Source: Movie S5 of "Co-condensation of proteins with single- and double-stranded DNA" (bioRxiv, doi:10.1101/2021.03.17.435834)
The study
The authors use optical tweezers, confocal fluorescence microscopy and microfluidics to examine in vitro how the protein Fused-in-Sarcoma (FUS) interacts with individual DNA molecules under controlled extension. No cells are filmed.

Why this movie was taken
It belongs to the experiments on double-stranded DNA. One lambda phage DNA molecule (contour length about 16.5 µm) is tethered between two trapped polystyrene beads in a solution of purified full-length FUS-EGFP (100 nM in the movie caption; the main text gives 200 nM for this assay). Changing the bead separation repeatedly relaxes and stretches the DNA between about 16 and 8 µm end-to-end, below its contour length; the methods give 0.5 µm/s with 20 s pauses. The single greyscale channel shows FUS-EGFP fluorescence; the DNA itself is not labelled. Single panel, with a clock in seconds (3 to 144 s in the usable frames); methods state 2 frames per second. Bead size 4 µm serves as scale.

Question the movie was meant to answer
How is FUS distributed along double-stranded DNA as its end-to-end distance changes, and how does this compare between repeated cycles?

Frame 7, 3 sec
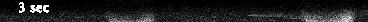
The system is one lambda DNA double helix held by its ends between two beads and now meeting FUS-EGFP. FUS is a nuclear RNA- and DNA-binding protein: its RNA-recognition motif, zinc finger and RGG repeats contact nucleic acids, while its disordered, prion-like domain lets FUS molecules attract one another. In other work, these weak multivalent contacts drive FUS to condense.

Near 16 µm the helix is almost straight and under tension; at 8 µm thermal motion coils it under only about 0.1 pN, so distant segments can meet. The experiment therefore asks whether bound FUS stays spread along slack DNA or bridges segments and gathers, and whether restretching undoes this equally well each cycle.

For the first two seconds the solution is dark and the beads barely visible, with no line between them. Within second 3 the surrounding solution and the beads brighten progressively, so the tether has probably just entered the FUS solution. The beads are several diameters apart, so the DNA is held extended. FUS-EGFP marks only a short, thin stretch leading from one bead. Because solution, beads and DNA are all brightening during this one scan, the partial line probably catches binding as it starts, or DNA pushed sideways on entry; a single frame cannot decide. No compact FUS focus is clear between the beads.

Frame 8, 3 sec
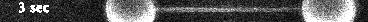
FUS-EGFP has coated the whole exposed length of the DNA within about half a second of reaching it, marking a thin, straight, continuous line from bead to bead. The solution and beads brightened over the same moment after two dark seconds, so this is probably real, fast FUS binding as the tether enters the protein solution. No compact focus stands out, so FUS seems to be spread along an extended helix. This fits many FUS molecules each contacting DNA locally, with distant segments held too far apart to be bridged.

The beads are brightest at their rims, which supports FUS adsorbing to their surfaces.

The line is stronger over the half nearer the bead on one side and around mid-molecule. That could be uneven FUS loading, but also slight defocus or noise. The gap spans about three apparent bead diameters, too blurred by glow to give the exact extension. This coating is the reference for the coming relaxation.

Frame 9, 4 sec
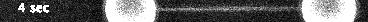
FUS-EGFP is still accumulating on the bead surfaces, while its signal along the extended DNA does not increase further. Both beads have become clearly brighter within about half a second, although the solution around them has not, so a simple gain in recording brightness is an unlikely cause. Polystyrene readily adsorbs proteins, and continued adsorption fits beads that have only just met the FUS solution. The DNA, a far smaller surface, apparently took up its first coat within the preceding half second; the line is if anything slightly weaker now, which slight defocus could explain.

The bead separation is unchanged, so the DNA remains extended and relaxation has not begun. FUS still marks a thin, straight line with no lasting focus. Its signal is now equal over the two halves and somewhat stronger around mid-molecule, so the stronger half noted before was probably noise or incomplete loading. At this extension, FUS stays distributed along the helix.

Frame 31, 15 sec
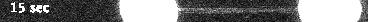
Two things happen to the FUS-coated DNA: it is briefly thrown sideways, and then the relaxation begins. At 6–7 s the line disappears from its place for about three frames and FUS-EGFP shows only as scattered streaks off to one side, while the surrounding solution brightens; by 8 s the full straight line is back. The extended DNA was therefore probably swung by a pulse of flow or stage movement in the FUS channel, without breaking or losing its coat.

From about 11 s one bead stays put while the other moves toward it at about 0.4 µm per second, giving the DNA slack. By 15 s the end-to-end distance is probably near 14 µm if it started at 16. Tension in a worm-like polymer such as DNA falls steeply over this range, probably to about 1 pN, still enough to keep distant segments apart. FUS-EGFP accordingly still marks a line from bead to bead with no lasting focus. The line becomes broader by 15 s but not weaker overall, which fits a looser helix fluctuating sideways, although slight defocus could add to it. FUS therefore shows no sign of gathering yet, as expected if bridging needs more slack.

The beads' signal filled in to saturation by about 6 s, supporting rapid early FUS adsorption; later uptake is hidden by saturation.

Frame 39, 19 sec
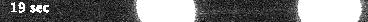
The DNA is still being relaxed, and its FUS coat is becoming hard to see rather than gathering. The moving bead advances steadily, leaving the end-to-end distance probably at 12 to 13 µm by 19 s if it began at 16. For bare DNA, a worm-like chain would then carry only about 0.4 pN, so thermal motion should swing it more widely.

FUS-EGFP marks a clear line until about 16 s. The line then fades first toward the stationary bead, shifts sideways between frames around 17 s, and survives only as faint traces by 18 to 19 s. The slackening DNA is therefore probably wandering through and out of the thin focal slice. Thermal swings alone should be only a few tenths of a µm, so drag or a slight height mismatch between the beads may add to this.

FUS unbinding cannot be excluded, though lower tension offers no obvious reason for it. Restretching will help tell. No focus is visible, but one outside the slice would be missed.

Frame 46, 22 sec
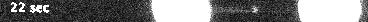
FUS-EGFP has begun to gather at one place on the slackening DNA. As the moving bead closes to probably about 11 µm end-to-end, a compact focus emerges at the middle of the molecule: a possible hint at 20 s near 12 µm, distinct late in second 21 near 11.4 µm, dim, then its brightest at 22 s. Its recurrence at nearly the same place makes noise unlikely, and the dimming probably reflects motion through the focal slice.

Bare DNA at this extension would carry only about 0.2 pN. FUS-coated segments can now probably meet and be held together by FUS–FUS contacts, reeling slack into a small FUS–DNA cluster. A FUS aggregate landing from solution, or a transient DNA loop, could look similar; whether the focus grows and disperses on restretching will test this.

FUS still marks DNA between the focus and the moving bead, arguing against wholesale unbinding. The other half remains nearly invisible, perhaps out of focus or more sparsely coated.

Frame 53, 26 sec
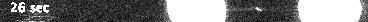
FUS is maintaining one focus on the slackening DNA, which supports a tethered FUS–DNA cluster over a passing loop or stray aggregate. As the end-to-end distance falls to probably about 9.5 µm, the focus stays throughout and is compact and bright at 26 s. Its flicker and brief doubling at 23 s probably reflect motion through the focal slice and during scanning, so growth is not yet proven.

The focus shifts only slightly toward the stationary bead, so the DNA arm leading to the moving bead shortens most. Even shortening would have pushed the focus farther; the lag suggests that the cluster takes up slack mainly from this arm, where FUS is more visible. FUS–FUS contacts could be bridging segments there, although greater slack in this arm could look similar.

FUS still marks a thin, fairly straight line along this arm. A faint trace on the opposite arm at 25–26 s suggests FUS remained there but was out of focus or sparse.

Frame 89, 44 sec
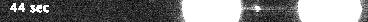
The single FUS–DNA cluster now persists through a pause at low extension, without an obvious trend in size. The moving bead stops near 29–30 s, leaving the end-to-end distance probably at the planned 8 µm, where bare DNA would carry only about 0.1 pN. During that last approach, the focus holds its distance from the stationary bead while the arm to the moving bead nearly halves, which strengthens the idea that slack enters mainly from this side, either into the cluster or as looser DNA.

The focus looks somewhat larger during the pause than at 26 s, probably as FUS-coated DNA gathers, but saturation and defocus hide its true content. It wanders back and forth by roughly half a µm, as expected for a cluster on a soft tether.

FUS-EGFP now marks both arms, especially at 41–44 s, so the far arm was mainly out of focus earlier, not stripped. Clustered and spread FUS thus coexist on one molecule; restretching must show whether the cluster dissolves.

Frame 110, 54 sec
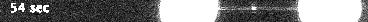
Restretching has begun, and the FUS–DNA cluster survives its first few seconds while its bright area gets smaller. The pause ends between 49 and 51 s, and by 54 s the DNA is extended to probably about 10 µm, where bare DNA would carry only about 0.2 pN, a weak pull on a cluster held by many FUS contacts.

The arm toward the moving bead roughly doubles in visible length, while the focus shifts only slightly and the other arm lengthens little. This mirrors the relaxation: slack leaves mainly through the arm it entered by, either as loose DNA straightening or as FUS-bridged DNA pulled out of the cluster. The focus looks more compact at 53–54 s than at 50–51 s, which would fit some release, but it was briefly just as small at 46 s, so dissolution is not shown.

FUS-EGFP marks both arms as a straighter line, confirming that FUS stayed spread outside the cluster. The focus first became distinct near 11–11.5 µm, so survival well beyond that would indicate hysteresis.

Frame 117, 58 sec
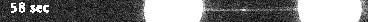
The FUS–DNA cluster persists as the helix is stretched to probably 11.5–12 µm, and is shrinking. Its bright area flickers but has declined since the restretch began; the focus is still compact at 57 s, then smaller and weaker at 58 s, although the DNA line is then thin and sharp, so simple defocus is a less likely cause. Rising tension, only about 0.3 pN for bare DNA, is probably pulling FUS-bridged segments apart, so that DNA and FUS leave the cluster gradually. Saturation and movement during scanning keep this from being a measure of its content.

The focus now follows the moving bead over roughly two-thirds of its travel, so both arms lengthen, the stationary side more. Slack therefore no longer leaves mainly through the moving-bead arm as it did up to 54 s; tension probably reaches both sides as the loose DNA straightens.

FUS-EGFP marks both arms throughout; the line's brief doubling at 57 s is probably movement during scanning. The focus has slightly outlasted the extension where it first became distinct, hinting at small hysteresis, though defocus then could have hidden earlier onset.

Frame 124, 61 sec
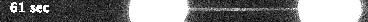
The FUS–DNA cluster comes apart as the helix is stretched through probably about 12 µm, and FUS returns to a spread coat. The focus, already reduced, is still distinct late in second 58 but absent by 59 s. It does not recover as compact by 61 s, when the DNA is probably near 13 µm. Because the DNA line is thin and sharp in several frames without it, defocus is an unlikely cause.

Tension, only about 0.3–0.5 pN for bare DNA, probably pulls bridged segments apart faster than weak FUS–FUS contacts re-form. The cluster thus shrank over several seconds of stretching and then lost its last compact part within about half a second. This fits gradual unravelling with a final, perhaps cooperative, opening.

A slightly brighter, ragged stretch remains near the same fractional position along the DNA. Some released FUS may stay locally bound, but mid-molecule was already slightly brighter before the first relaxation, so this part of the DNA may simply bind more FUS. Loss of some FUS to solution cannot be excluded. Dissolving slightly beyond the extension where the focus first appeared suggests modest hysteresis at most.

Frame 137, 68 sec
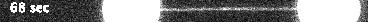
FUS remains spread along the DNA as the stretch is completed, so the cluster has stayed dissolved and shows no sign of re-forming. By 68 s the end-to-end distance reaches probably the planned 16 µm. Over this interval, bare DNA's tension would rise from roughly 0.5 to about 10 pN. That leaves almost no slack for distant segments to be bridged, while local FUS–DNA binding can continue.

FUS-EGFP marks a continuous line from bead to bead throughout. The line does not fade as the helix lengthens; it is somewhat brighter than on the extended DNA before the first relaxation, arguing against large-scale FUS loss when the cluster opened. Better focus or fresh binding from solution could explain the gain. Its broadening at 65 s is brief, so probably sideways motion.

A slightly brighter stretch recurs near mid-molecule, close to the former cluster, and keeps its fractional position as the tether lengthens, so it is probably a locally denser FUS coat carried on the DNA. The same region was mildly brighter before any cluster formed, so it need not be a cluster remnant. Gathering on this helix therefore looks largely reversible; the next relaxation can test whether FUS clusters at the same place.

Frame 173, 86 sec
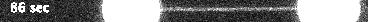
FUS stays spread along the fully extended DNA throughout the high-extension pause, and no cluster re-forms. The bead separation does not change from 68 to 86 s, near the planned 16 µm. There bare DNA would carry roughly 10 pN, leaving almost no slack for distant segments to be bridged.

FUS-EGFP marks a straight, continuous line of roughly constant brightness for about 18 s, so the coat appears near steady state. It is about 40% brighter than on the extended DNA before the first relaxation, so FUS probably loaded further during the first cycle, although better focus could contribute. Individual FUS molecules may still exchange with the solution, which this signal cannot show. A stretch slightly on the moving-bead side of the middle stays about a fifth to a quarter brighter than its flanks through the pause without sharpening into a focus. A similar, slightly weaker excess was present there before the first cluster, so a local preference of this DNA for FUS is at least as likely as a retained cluster remnant.

At 74 s a very bright particle, probably a FUS-EGFP aggregate, drifts through the solution beyond one bead without reaching the DNA. Landing aggregates are therefore conceivable, but the earlier focus's dispersal on stretching still favours a FUS–DNA cluster.

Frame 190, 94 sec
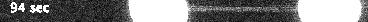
The second relaxation has begun, and FUS is again spread along the slackening DNA without gathering. After holding through about 87 s, the same bead moves inward at roughly 0.4–0.5 µm/s, as in the first cycle, leaving the end-to-end distance probably near 13 µm at 94 s. Bare DNA's tension would fall from about 10 to about 0.6 pN, probably still enough to keep distant segments from being bridged.

FUS-EGFP marks a sharp line until about 90 s. The line then weakens near the stationary bead at 91 s and becomes broader and fainter by 93–94 s, though still traceable across the gap. The first relaxation looked similar, so DNA fluctuating through and out of the focal slice remains likelier than FUS unbinding.

The brighter mid-molecule stretch at 87 s has not sharpened into a focus, so no remnant is visibly seeding a cluster. The first focus appeared near 10–11 µm; that range will test whether gathering repeats.

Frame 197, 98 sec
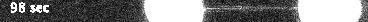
FUS still coats the slackening DNA, and a first sign of renewed gathering is appearing, but no compact cluster has formed. The moving bead advances steadily, leaving the end-to-end distance probably at 11.5–12 µm by 98 s, where bare DNA would carry only about 0.25 pN. That tension is already slightly below the level at which the first cluster came apart, so distant FUS-coated segments should increasingly be able to meet.

FUS-EGFP marks a line that alternates between thin and ragged within a second, consistent with looser DNA moving through the focal slice. From about 97 s, a small brighter irregularity recurs about 40% of the way from the moving bead, toward mid-molecule, close to where the first cluster opened. At 98 s it ends the clearer stretch leading from the moving bead, while the far arm is fainter, again as in the first cycle. It is barely above flicker in each frame but keeps one place, so it is probably a nascent cluster or the locally denser coat, though a transient DNA bend cannot be excluded. Whether it sharpens on further slackening will decide.

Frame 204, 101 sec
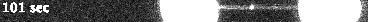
FUS gathers again on the same DNA, so clustering repeats in the second cycle. The mid-molecule irregularity brightens from 99 s at probably 11–11.5 µm, sharpens into a compact focus at 100 s, and persists at 101 s, making it likely that the irregularity at 97–98 s was the nascent cluster. The end-to-end distance is now probably 10–10.5 µm, where bare DNA would carry only about 0.2 pN. The onset falls close to that of the first focus. Slack DNA meeting its own FUS coat therefore seems to set the onset, which makes a chance aggregate landing unlikely.

The focus follows the moving bead over about two-thirds of its travel, staying near 40% of the span from it. Both arms thus shorten, unlike the mostly one-sided shortening in cycle one, whose focus arose nearer the exact middle. Recurrence in the same region could reflect DNA sequence, a retained FUS remnant, or the freer motion of mid-tether DNA; the region's slightly denser coat already before the first cluster makes a remnant unnecessary.

FUS still coats both arms. A weak bright patch on the far arm flickers too much to call a second cluster.

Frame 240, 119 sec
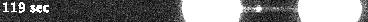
The re-formed FUS–DNA cluster persists through the rest of the second relaxation and into the low-extension pause, while FUS still coats both DNA arms. The bead stops between 104 and 107 s, leaving the end-to-end distance probably near 8 µm, where bare DNA would carry about 0.1 pN, too little to visibly pull the FUS contacts apart.

During this last approach, the focus follows the bead over only about 40% of its travel, so the moving-bead arm shortens more. This is closer to cycle one than I suggested at 101 s; slack on that side may be entering the cluster or simply be looser DNA.

Through the pause, the focus stays about a third of the way from the moving bead, wandering a few tenths of a µm. It looks larger at 107, 110 and 119 s but smaller at 113 and 116 s, giving no trend. Gathering may therefore have reached a balance between bridging and DNA tension, although saturation could hide growth. The far-arm patch has not become a second cluster.

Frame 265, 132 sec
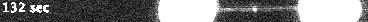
The FUS–DNA cluster lasts through the second low-extension pause and is being restretched again, now with signs of shrinking. Until about 126 s the focus keeps its place and stays bright without clear growth, consistent with a balance between FUS bridging and DNA tension. The bead then moves out at a steady rate, bringing the end-to-end distance to probably 10–10.5 µm by 132 s, where bare DNA would carry only about 0.2 pN.

The focus is large at 126 and 128 s, but smaller at 130 and 132 s and weaker at 132 s. Early release of FUS-bridged DNA would explain this, although motion or defocus could contribute.

The arm to the moving bead roughly doubles while the far arm lengthens only slightly, as early in the first restretch. Slack on this side, loose or released from the cluster, therefore probably pays out first. FUS still coats both arms. Cycle one's cluster opened near 12 µm, so the next few seconds will test whether dissolution repeats there.

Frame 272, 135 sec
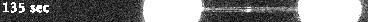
The FUS–DNA cluster still holds as the helix is stretched to probably 11.5–12 µm, just short of where the first cluster opened, but it continues to shrink. Bare DNA would carry only about 0.3 pN here, so some FUS bridges can apparently still re-form about as fast as tension breaks them.

The focus is small and weak around 134 s, barely brighter than the coat, but is compact again early in second 135 and broad and bright by its end. These swings sit on a decline since the restretch began, as in cycle one, so tension is probably drawing FUS-bridged DNA out gradually. The late rebound could be reversible loosening and re-gathering, but movement during scanning, which also seems to double the line at 135 s, could explain much of it.

The focus now follows the moving bead over nearly half its travel, so both arms lengthen by similar amounts. As in cycle one, tension probably now reaches both sides as the first slack has paid out. FUS still coats both arms, so clustered and spread FUS continue to coexist.

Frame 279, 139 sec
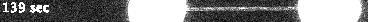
The FUS–DNA cluster comes apart again, returning FUS to a spread coat as in the first cycle. The focus, bright late in second 135, has collapsed to a faint spot about half a second later and does not regain its compactness by 139 s. Defocus is unlikely, because the DNA line is thin and sharp at 136 s without it.

The loss occurs at probably about 12 µm, matching the first opening extension. Bare DNA would carry only about 0.3 pN there, so a similar small pull probably tips the balance from FUS bridging to unravelling each time. As in cycle one, a cluster that had been shrinking for several seconds loses its last compact part abruptly, which fits gradual release ending in a perhaps cooperative opening.

By 139 s the DNA is at probably 13–13.5 µm, and FUS still coats it from bead to bead without fading. Large-scale unbinding is therefore unlikely, though rebinding could mask some loss. A faintly brighter stretch stays at about half the span, where the cluster was; it resembles the excess seen before any clustering, so a locally denser coat is likely, whether or not some cluster FUS is retained. FUS clustering on this helix thus follows slack reversibly, with little sign of hardening between cycles.

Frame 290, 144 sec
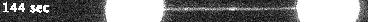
FUS stays spread along the DNA as the second restretch nears completion, so the cluster remains dissolved, just as in cycle one. The bead moves outward steadily up to 144 s, bringing the end-to-end distance to probably about 15.5 µm. Bare DNA's tension would rise from under 1 to several pN, leaving little slack for distant segments to be bridged. FUS-EGFP marks a straight line from bead to bead throughout, about as bright as after the first restretch, so again large-scale unbinding is unlikely.

A slightly brighter stretch persists about halfway along the DNA and keeps this fractional position as the tether lengthens. FUS there is therefore probably carried on the DNA, which strengthens the case for a locally denser coat. A similar but somewhat weaker excess existed before the first cluster, so a local DNA preference can account for much of it. It looks like a compact spot at 144 s, but only in that frame, so neither a tension-resistant remnant nor re-clustering is shown.

Across two cycles, FUS gathered visibly from probably about 11–11.5 µm and dispersed near 12 µm, so DNA slack appears to control its condensation reversibly.

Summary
FUS binds along one lambda DNA helix. Probably, when slack lets coated segments meet, weak FUS–FUS contacts bridge them into a cluster; tension opposes this. The tether met FUS at about 3 s and was coated from bead to bead within about half a second; at 6–7 s it was briefly swung sideways, probably by flow, and returned intact. During relaxation from 11 s, one focus became distinct at 21–22 s at mid-molecule, at probably 11–11.5 µm end-to-end. It grew as slack increased, then kept its size through the pause near 8 µm, while FUS still coated both arms. During restretching it shrank over several seconds and vanished at 58–59 s, near 12 µm; the coat remained continuous through the pause at about 16 µm (68–87 s). The second relaxation brought a focus back at 99–100 s, near the same extension and in the same region; it persisted, shrank on restretching and was lost at 135–136 s, again near 12 µm. The coat on taut DNA was about 40% brighter after the first cycle than before it, so FUS redistributed and probably loaded further rather than leaving the DNA. Bridging itself is inferred, because the DNA is unlabelled.

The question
On extended double-stranded DNA, FUS is spread along the whole molecule (8–10, 61 and 144 s). On slack DNA, part of it gathers into a single focus while the rest stays spread (22 and 101 s). The focus enlarges with slack, shrinks with stretch, and disperses, and the second cycle repeats this at similar extensions, at a similar focus size and in the same region (about 40–50% of the span from the moving bead), with no sign of hardening. The movie answers clearly for reversible, extension-dependent gathering on this molecule. It answers only partly for amounts: saturation, defocus (notably 18–20 s) and bead glow prevent measuring how much FUS clusters or whether each cycle gathers equally. Distances are estimates, and this is one molecule over two cycles.

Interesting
1. FUS clusters twice in the middle region, and a mildly brighter stretch lies there on taut DNA both after the clusters and before the first one formed. This makes a retained FUS remnant unnecessary and favours a DNA sequence preference, or mid-tether mobility for the clustering itself. Recurrence is fairly sure; the cause is not. Test: map foci on many molecules with known orientation, and bleach the bright stretch before relaxing.

2. Each cluster shrinks over several seconds of stretching and loses its last compact part within about half a second, at an extension where bare DNA would carry only about 0.3 pN, slightly beyond where it becomes distinct. Forces reported for other protein–DNA co-condensates are typically below 1 pN (PMC9271091), so this fits. It suggests gradual release of bridged DNA, ending in a perhaps cooperative opening, with small hysteresis. The shrinkage and loss are fairly sure; force and hysteresis are not. Test: measure force directly, vary pulling speed and hold times, and use FUS lacking the prion-like domain.

3. One cluster coexists with coated arms, and its size follows extension but not time during pauses of about 20 s. This suggests that bridging balances DNA tension at each extension, although limited FUS density could also stop growth. Confidence is moderate because of saturation. Test: unsaturated imaging, labelled DNA, longer pauses and a FUS concentration series.

